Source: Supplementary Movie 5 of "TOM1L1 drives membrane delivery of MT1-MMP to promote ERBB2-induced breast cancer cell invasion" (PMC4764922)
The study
The authors ask what the trafficking adaptor protein TOM1L1 does in cells transformed by the oncogene ERBB2, including how it relates to the movement of the matrix-degrading membrane protease MT1-MMP and to invasion.

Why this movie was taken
It is part of the work on how MT1-MMP-containing vesicles move, here using paclitaxel (Taxol, 2 µM), a drug that stabilises microtubules. The cells are 3T3-neu (NIH-3T3 mouse fibroblasts transformed with oncogenic ERBB2) expressing TOM1L1, plated on gelatin. Columns: mCherry-MT1-MMP (left, grey), GFP-Rab7, a late endosome/lysosome marker (middle, grey), and merge (right, MT1-MMP red, Rab7 green). Rows, top to bottom: NT (presumably not treated), then paclitaxel for 1, 17 and 25 min. White lines outline the cell; whether all rows show the same cell is not stated. Live confocal imaging, 63x objective. Each row plays about 1 min; the printed clock runs 0.00 to 58.74 s. The caption gives 390 ms between images, but the file has 93 frames, about 0.64 s apart by the clock. Scale bar 10 µm.

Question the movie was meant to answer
How are the MT1-MMP and Rab7 signals distributed relative to each other, how do the vesicles move, and does movement differ with time in paclitaxel?

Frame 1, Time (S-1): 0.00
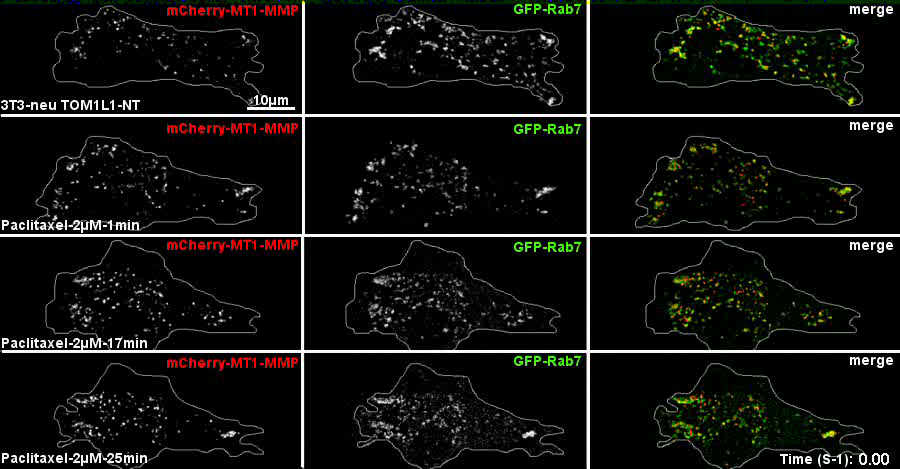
These transformed fibroblasts carry much of their MT1-MMP, a membrane-anchored protease that cuts matrix, in intracellular vesicles rather than only at the surface. Work in other invasive cells shows that MT1-MMP is endocytosed, reaches Rab7-positive late endosomes and can be returned to the plasma membrane over matrix contacts. Kinesins and dynein pull such endosomes along microtubules in opposite directions, so a vesicle typically alternates runs, reversals and pauses. Paclitaxel binds the microtubule lattice and suppresses its growth and shrinkage without removing the tracks, so the experiment asks whether transport needs dynamic microtubules or merely intact ones.

At the start, the untreated cell holds MT1-MMP in scattered puncta, many coinciding with Rab7, while other Rab7 endosomes carry little detectable protease. Both markers also gather in clusters at the cell's ends, where late endosomes have probably accumulated near the tips of microtubules. The paclitaxel-treated cells keep this arrangement, with puncta through the cell body and a shared cluster toward the narrow extension, compact at 1 and 25 min and looser at 17 min. Some MT1-MMP puncta there lack obvious Rab7, suggesting other compartments, although vesicles moving between channel exposures could also separate the signals. The finer Rab7 speckle at 25 min may be only noise as GFP fades. Motion cannot yet be judged.

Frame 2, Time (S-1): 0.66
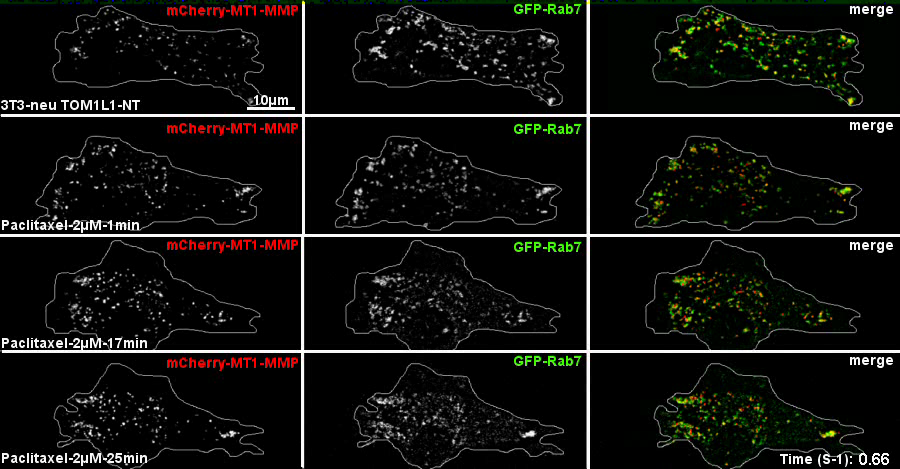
Over this two-thirds of a second the late endosomes largely keep their places in all four conditions. The Rab7 clusters at the cell ends stay put, both in the untreated cell and after 1, 17 and 25 min of paclitaxel, and MT1-MMP remains with them, so these endosomes are probably tethered, crowded or pausing rather than on a run. Among the scattered puncta, small shifts in position and brightness are too slight to link into directed runs. Motors in other cells carry late endosomes at up to about 1 µm/s, which would allow only about half a micrometre here, so neither persistent transport nor a paclitaxel effect can be judged yet.

The fine Rab7 speckle at 17 and 25 min does not repeat from one image to the next as the bright endosomes do, which favours the earlier reading of noise rather than a crowd of tiny endosomes.

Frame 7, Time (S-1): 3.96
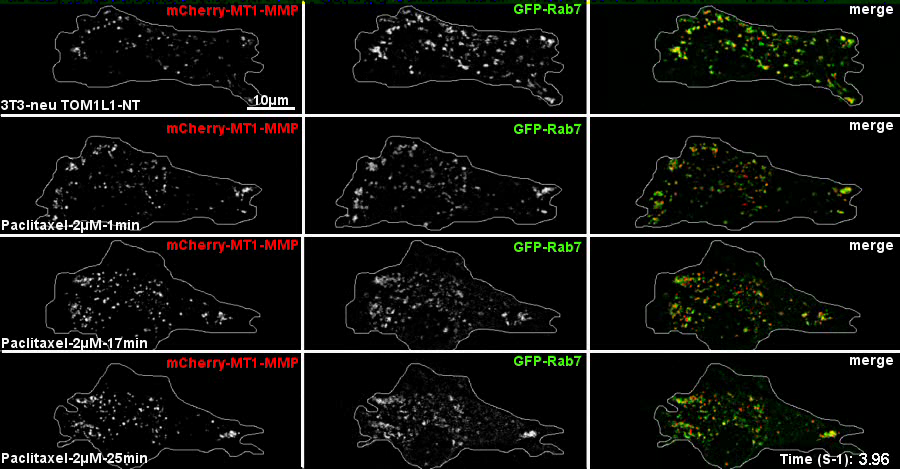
The late endosomes now shuffle locally without changing the cell's overall distribution of MT1-MMP. In the untreated cell, the Rab7 endosomes in the narrow projection loosen from a compact spot at its tip and spread along its axis, with some MT1-MMP among them. Short motor-driven movements along microtubules, or stretching of endosomes under motor pull, would probably produce this, although movement through the focal plane could contribute.

After 17 min of paclitaxel, the loosely scattered puncta in the extension draw together into an inner and an outer group, with both markers in each, so these endosomes are not locked in place. The clusters at 1 and 25 min largely hold their positions, with both markers still together. At about 1 µm/s, a continuous run could have covered roughly 3 µm in these 3.3 s, yet most endosomes stay near where they were, which fits pausing, tethering or back-and-forth motion. This happens with and without the drug, so a paclitaxel effect on transport is not yet evident.

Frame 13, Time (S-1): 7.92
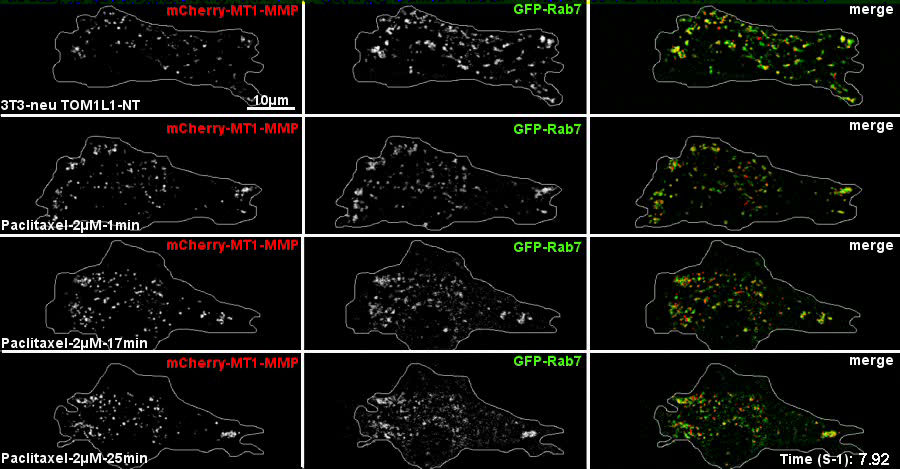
The late endosomes keep exchanging short displacements while the cell's overall distribution of MT1-MMP holds. After 17 min of paclitaxel, one endosome carrying both MT1-MMP and Rab7 leaves the outer side of the extension and travels about 2 µm to the inner group, at roughly 0.4 µm/s, and the gap between the two groups becomes clearer. The two markers follow the same path at the same time, so protease and Rab7 are on one vesicle here, and motors can evidently still move it along stabilised microtubules. At 25 min the cluster near the tip draws in a short tail but stays in place, and at 1 min it also holds its position.

In the untreated cell, the Rab7 endosomes in the narrow projection again change spacing along its axis, consistent with back-and-forth transport, although focus changes could contribute. Local mobility therefore persists at 17 min in paclitaxel. Whether runs become rarer or slower needs many endosomes to be followed.

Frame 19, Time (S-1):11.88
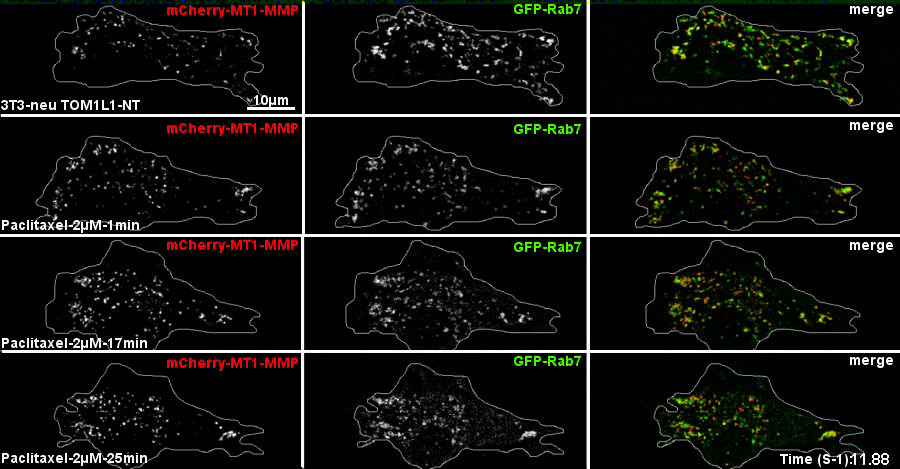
Late endosomes at the cell ends continue to be pulled apart and regrouped, and MT1-MMP goes with them. At 25 min in paclitaxel, a small MT1-MMP punctum leaves the tip cluster and moves about 2 µm toward an outlying punctum, while the cluster puts out a tail toward the cell body. Even after 25 min, then, an endosome can still be drawn out of a cluster, probably by a motor on an intact track. At 17 min a punctum is likewise pulled about 2 µm out of the outer group in the extension, and a fainter Rab7 strand from the inner group enters the gap. The tip cluster at 1 min changes shape but does not disperse.

In the untreated cell, Rab7 endosomes rearrange across the half nearest the projection, several appearing elongated or strung in short curved rows, probably along microtubules, which are not labelled here. These shifts look more widespread than in paclitaxel, where most puncta stay near their starting places, but Rab7 is also brighter here, which makes them easier to see.

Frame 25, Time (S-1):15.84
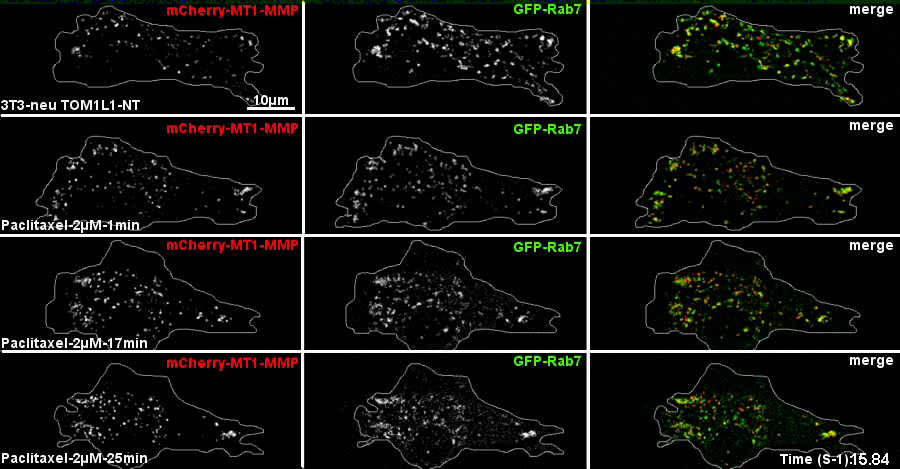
The untreated cell remodels its late endosome pattern more than the treated cells do over these 4 s. In the half nearest the projection, the elongated Rab7 endosomes and short curved rows break up into more separate puncta, and one endosome can be followed for about 3 µm toward that end at roughly 0.6 µm/s, a speed that fits microtubule motors. Those in the projection are drawn from a clump near the tip into a narrow line along its axis, though focus shifts could alter these shapes too. At the opposite end, a branched cluster carrying both markers begins to tighten.

At 1 min in paclitaxel, the cell keeps most of its Rab7 endosomes in place, including the tip cluster. Since stabilised microtubules remain as tracks, reduced movement could mean altered motor engagement or loss of transport that depends on growing ends, but cell differences and dimmer Rab7 are not excluded.

Mobility is still not abolished later. At 17 min the punctum pulled out of the outer group pauses beside it, with fainter Rab7 in the gap. At 25 min the punctum that left the tip cluster has joined the outlying one, and the pair now moves as one.

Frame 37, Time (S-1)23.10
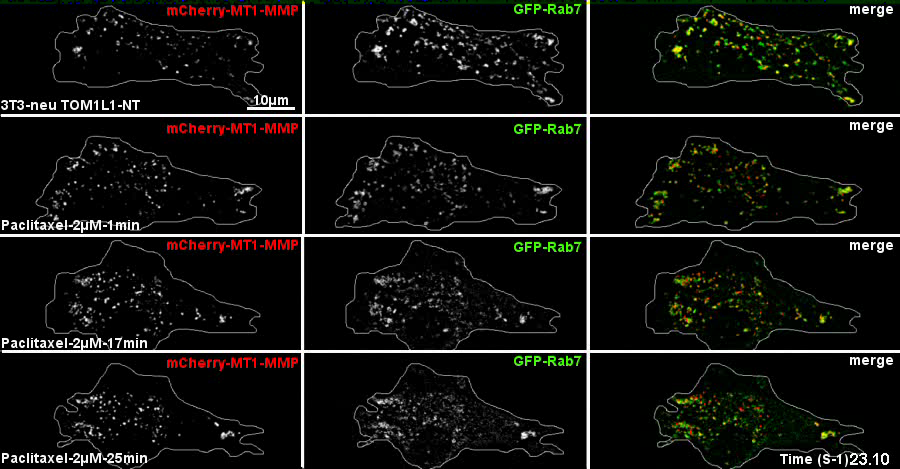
The untreated cell's late endosomes reverse some of their earlier spreading. Those drawn into a line along the projection shorten again toward its tip, where MT1-MMP and Rab7 overlap strongly, and the branched cluster at the opposite end tightens into a denser patch. Meanwhile a third group, in the lobe beside the projection, does the opposite and strings out toward the cell body. Such mixed behaviour fits bidirectional transport, probably kinesin and dynein alternating on the same endosomes, better than one-way delivery or a whole-cell focus shift.

The paclitaxel-treated cells change less but are not still. At 17 min the punctum that had left the outer group returns to it, covering about 2.4 µm at roughly half a micrometre per second, and the group tightens; this out-and-back trip shows that reversal survives on stabilised microtubules. At 25 min the joined MT1-MMP punctum draws slightly nearer the tip cluster, which separates into two lobes. At 1 min the tip cluster only reshapes in place.

Runs of a few micrometres are therefore possible in paclitaxel, but most endosomes there stay confined, although dim Rab7 at 17 and 25 min makes small ones harder to follow.

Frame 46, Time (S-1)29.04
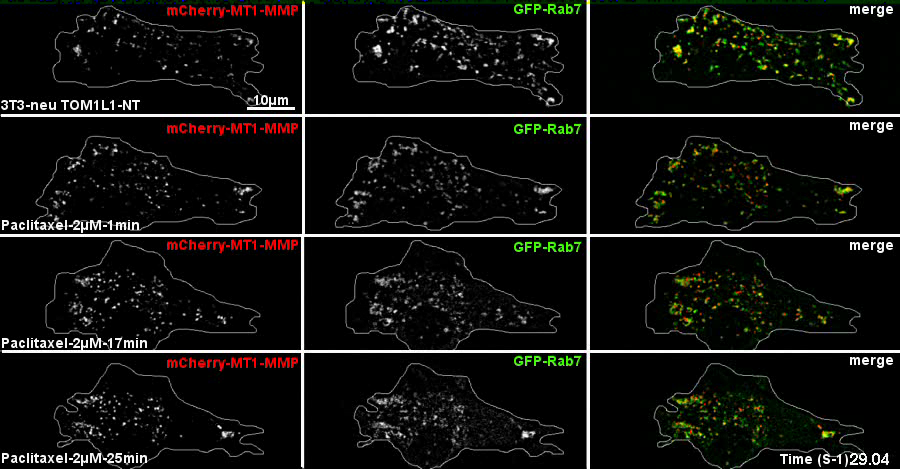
The untreated cell keeps its late endosomes gathered at both ends. In the narrow projection, the spot at the tip shortens into a small arc while endosomes along the neck persist. At the opposite end, the already tightened patch pulls in its remaining lobe to become one rounded cluster with MT1-MMP in it, and a small elongated endosome carrying both markers stays apart beside it. This is probably short motor-driven movement followed by tethering or crowding, though docking, fusion and focal changes look alike here.

The paclitaxel-treated cells again show smaller changes. At 1 min the tip cluster and most scattered endosomes keep their places. At 17 min the outer group in the extension loosens into separate pieces, reversing its recent tightening. At 25 min the MT1-MMP punctum beside the tip cluster closes in from about 2 to 1.3 µm; MT1-MMP now dominates there, perhaps because Rab7 is dim or the vesicle moved between exposures. Protease-bearing compartments thus still move locally, and the contrast with the untreated cell is consistent with reduced transport but rests on few cells.

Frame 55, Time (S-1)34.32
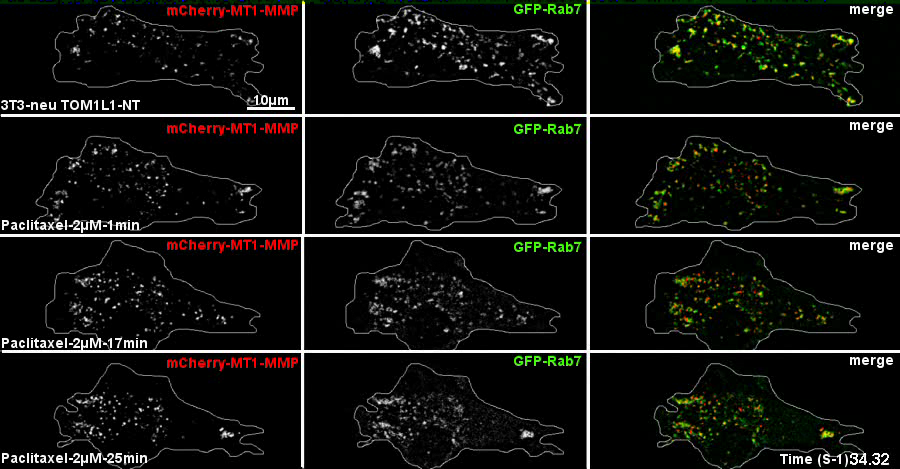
The untreated cell keeps its gathered late endosomes in place. At the end opposite the projection, the Rab7 patch changes from rounded to more angular without shedding a piece, and MT1-MMP stays with it. The projection tip remains occupied too, and the strung-out group in the neighbouring lobe forms a nearly continuous row. Holding at these ends therefore lasts several seconds while the shape of each group keeps changing, as expected if crowded endosomes jostle under opposing motors without leaving.

At 25 min in paclitaxel, the small MT1-MMP-rich punctum closes the remaining gap and touches the tip cluster at about 33 s. It has moved only about a micrometre in 5 s, so this is a short, slow approach; fusion cannot be distinguished from contact. At 1 min the tip cluster only reshapes, and at 17 min the outer group in the extension stays open, as a loose arc. Protease-bearing endosomes in the treated cells thus remain mobile but mostly confined.

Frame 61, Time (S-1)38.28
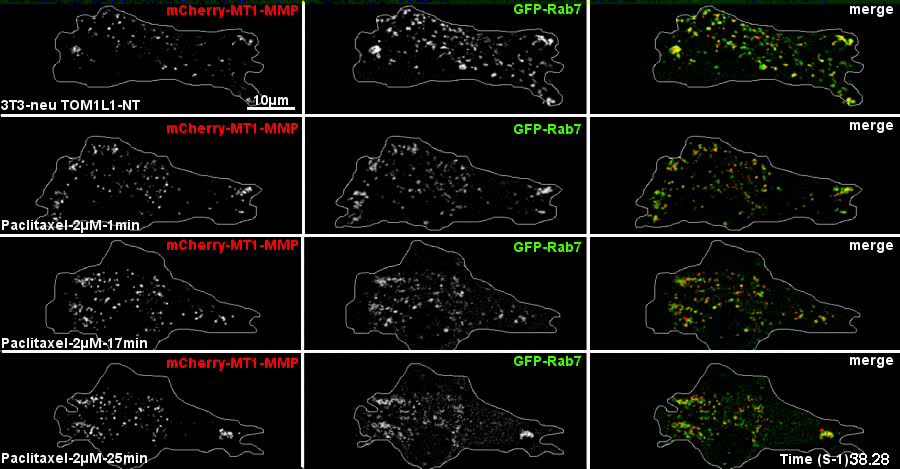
The untreated cell holds its patch of late endosomes opposite the projection and packs it slightly tighter, with MT1-MMP concentrated in it. The patch has now kept together for about 15 s, which suggests tethering or crowding that resists the motors, although fusion of some members is possible. At the projection tip the endosomes spread a little along the axis again, and the row in the neighbouring lobe begins to shorten, so each site follows its own timing.

After 17 min of paclitaxel, the outer group in the extension stays in place as an arc, with one punctum at its edge, still carrying both markers. The 1 min tip cluster only reshapes. At 25 min the small MT1-MMP-rich punctum stays against its cluster, so the contact has lasted about 5 s; that fits tethering or fusion equally well. Most scattered endosomes in the treated cells hold position, so their movement remains local, and comparing 17 with 25 min through Rab7 is limited by its dim, noisy signal.

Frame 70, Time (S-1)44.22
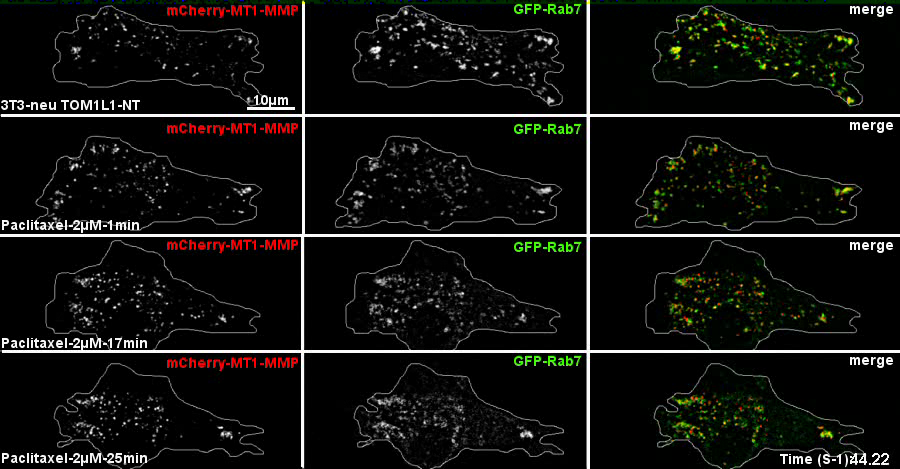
At 25 min in paclitaxel, the MT1-MMP-rich punctum comes away from the tip cluster after about 8 s of contact and now sits roughly a micrometre from it. It kept its identity, so the contact was reversible docking, or at most a transient fusion, rather than full merging. The separation also shows that these endosomes can be pulled apart again this late in the drug.

At 17 min the inner group in the extension breaks into separate puncta, several strung toward the cell body, while the outer group draws together into a compact spot. MT1-MMP changes in the same way in both, consistent with short pulls on shared endosomes. At 1 min an MT1-MMP punctum in the cell body begins to travel, covering about 2 µm at roughly 0.4 µm/s, so runs are not absent there either.

In the untreated cell the patch opposite the projection stays dense, but a small lobe with both markers starts to stand apart at its edge. MT1-MMP in the patch keeps its strength, so protease is not being lost from these endosomes. The projection tip stays occupied.

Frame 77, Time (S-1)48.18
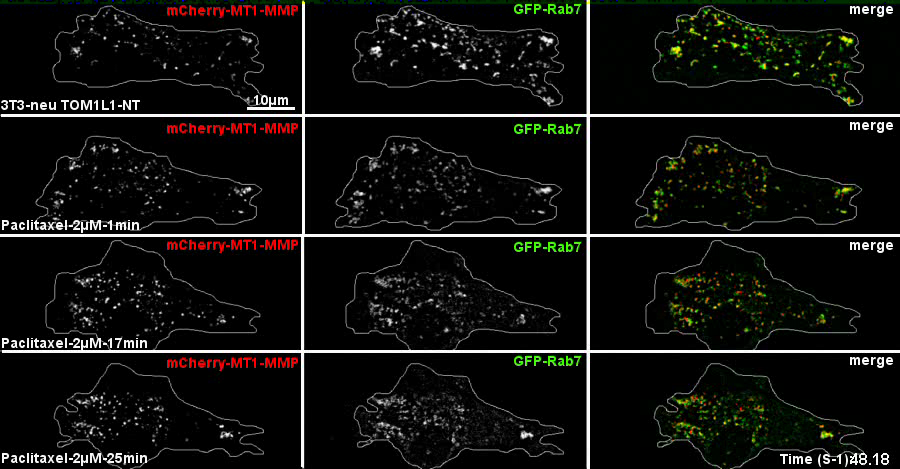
The untreated cell briefly loosens the late endosomes at its projection tip. The Rab7 spot spreads along the axis and loses about a fifth of its signal, and separate endosomes, some carrying MT1-MMP, remain along the neck. In the neighbouring lobe the long row has meanwhile contracted into one compact group, and the patch at the opposite end stays dense. The sites therefore hold and release independently, which a whole-cell focus shift would not readily explain. In the cell body, several Rab7 endosomes look elongated, and a curved one near the patch also carries MT1-MMP, probably stretched or lined up along microtubules by motor pull.

The paclitaxel-treated cells again rearrange mainly within existing clusters. At 17 min the outer group in the extension stays compact while the inner group remains dispersed. At 1 min an MT1-MMP-rich piece stands apart on the cell-body side of the tip cluster. At 25 min the detached punctum stays about a micrometre from its cluster. Scattered endosomes mostly keep their places, so confinement without complete arrest remains the best reading.

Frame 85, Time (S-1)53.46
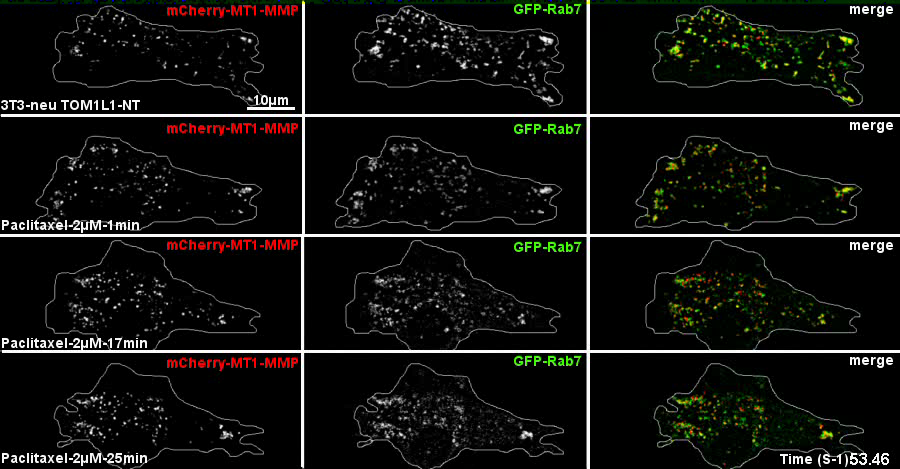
The untreated cell draws its projection-tip endosomes together again while it loosens the patch at the other end. At the tip, Rab7 regains the signal it had lost and shortens into an elongated spot that also carries MT1-MMP. The opposite patch opens: separate pieces with both markers now stand off its edge, though its total Rab7 hardly changes, so endosomes are moving apart rather than disappearing. The lobe beside the projection keeps its compact group. One site closing as another opens supports local capture and release, probably by opposing motors and transient tethers, though local focus changes could contribute.

The paclitaxel-treated cells keep their clusters in place. At 1 min the tip cluster and a small elongated Rab7 endosome beside it barely move. At 17 min the outer group in the extension separates into two lobes without losing signal. At 25 min both markers remain together in the tip cluster, with the detached punctum still close by. Long displacements remain rare in all three treated rows, and the MT1-MMP puncta are visibly steadier at 17 and 25 min than at 1 min.

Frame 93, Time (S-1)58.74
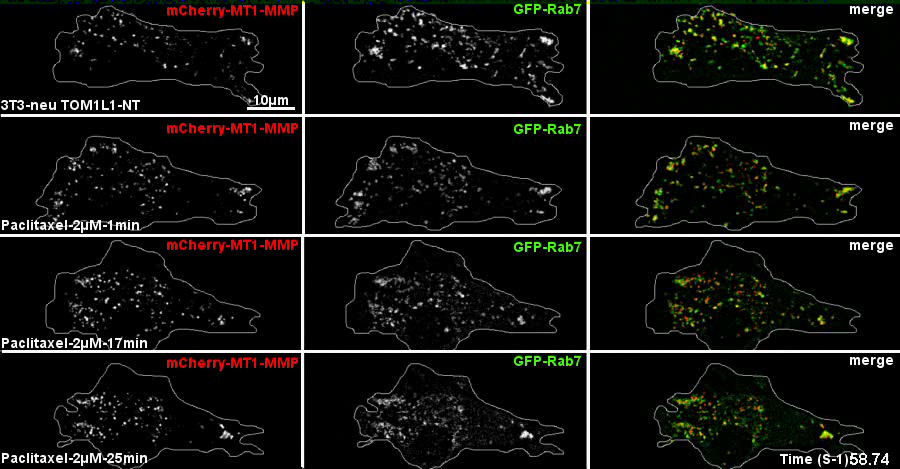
The untreated cell ends the minute with late endosomes still occupying both ends while those between them keep moving. At the projection tip, Rab7 and MT1-MMP lie together in a line along the axis; the opposite patch stays loosened, with pieces around its edge; and the lobe beside the projection holds a compact group. In the cell body, elongated and curved Rab7 endosomes change orientation and spacing, probably as motors pull them along microtubules.

The treated cells stay quieter. At 1 min the tip cluster and the elongated endosome beside it keep their places, at 17 min the two lobes of the outer group partly rejoin, and at 25 min the tip cluster points a short extension toward the detached punctum.

Over the whole minute, much of the MT1-MMP rides with Rab7 in every row, but its movement falls with time in paclitaxel. In about 5 s, MT1-MMP puncta shift by roughly 0.46 µm (root mean square) untreated, 0.34 µm at 1 min, 0.24 µm at 17 min and 0.18 µm at 25 min, and runs beyond 1.5 µm become rarer without vanishing. The last two rows are too close to separate firmly. Intact tracks alone may therefore not sustain normal transport; in HeLa cells, paclitaxel also reduces recycling of the Met receptor (PMC6519375). With one cell per row and a different untreated outline, cell differences and time under illumination remain alternatives.

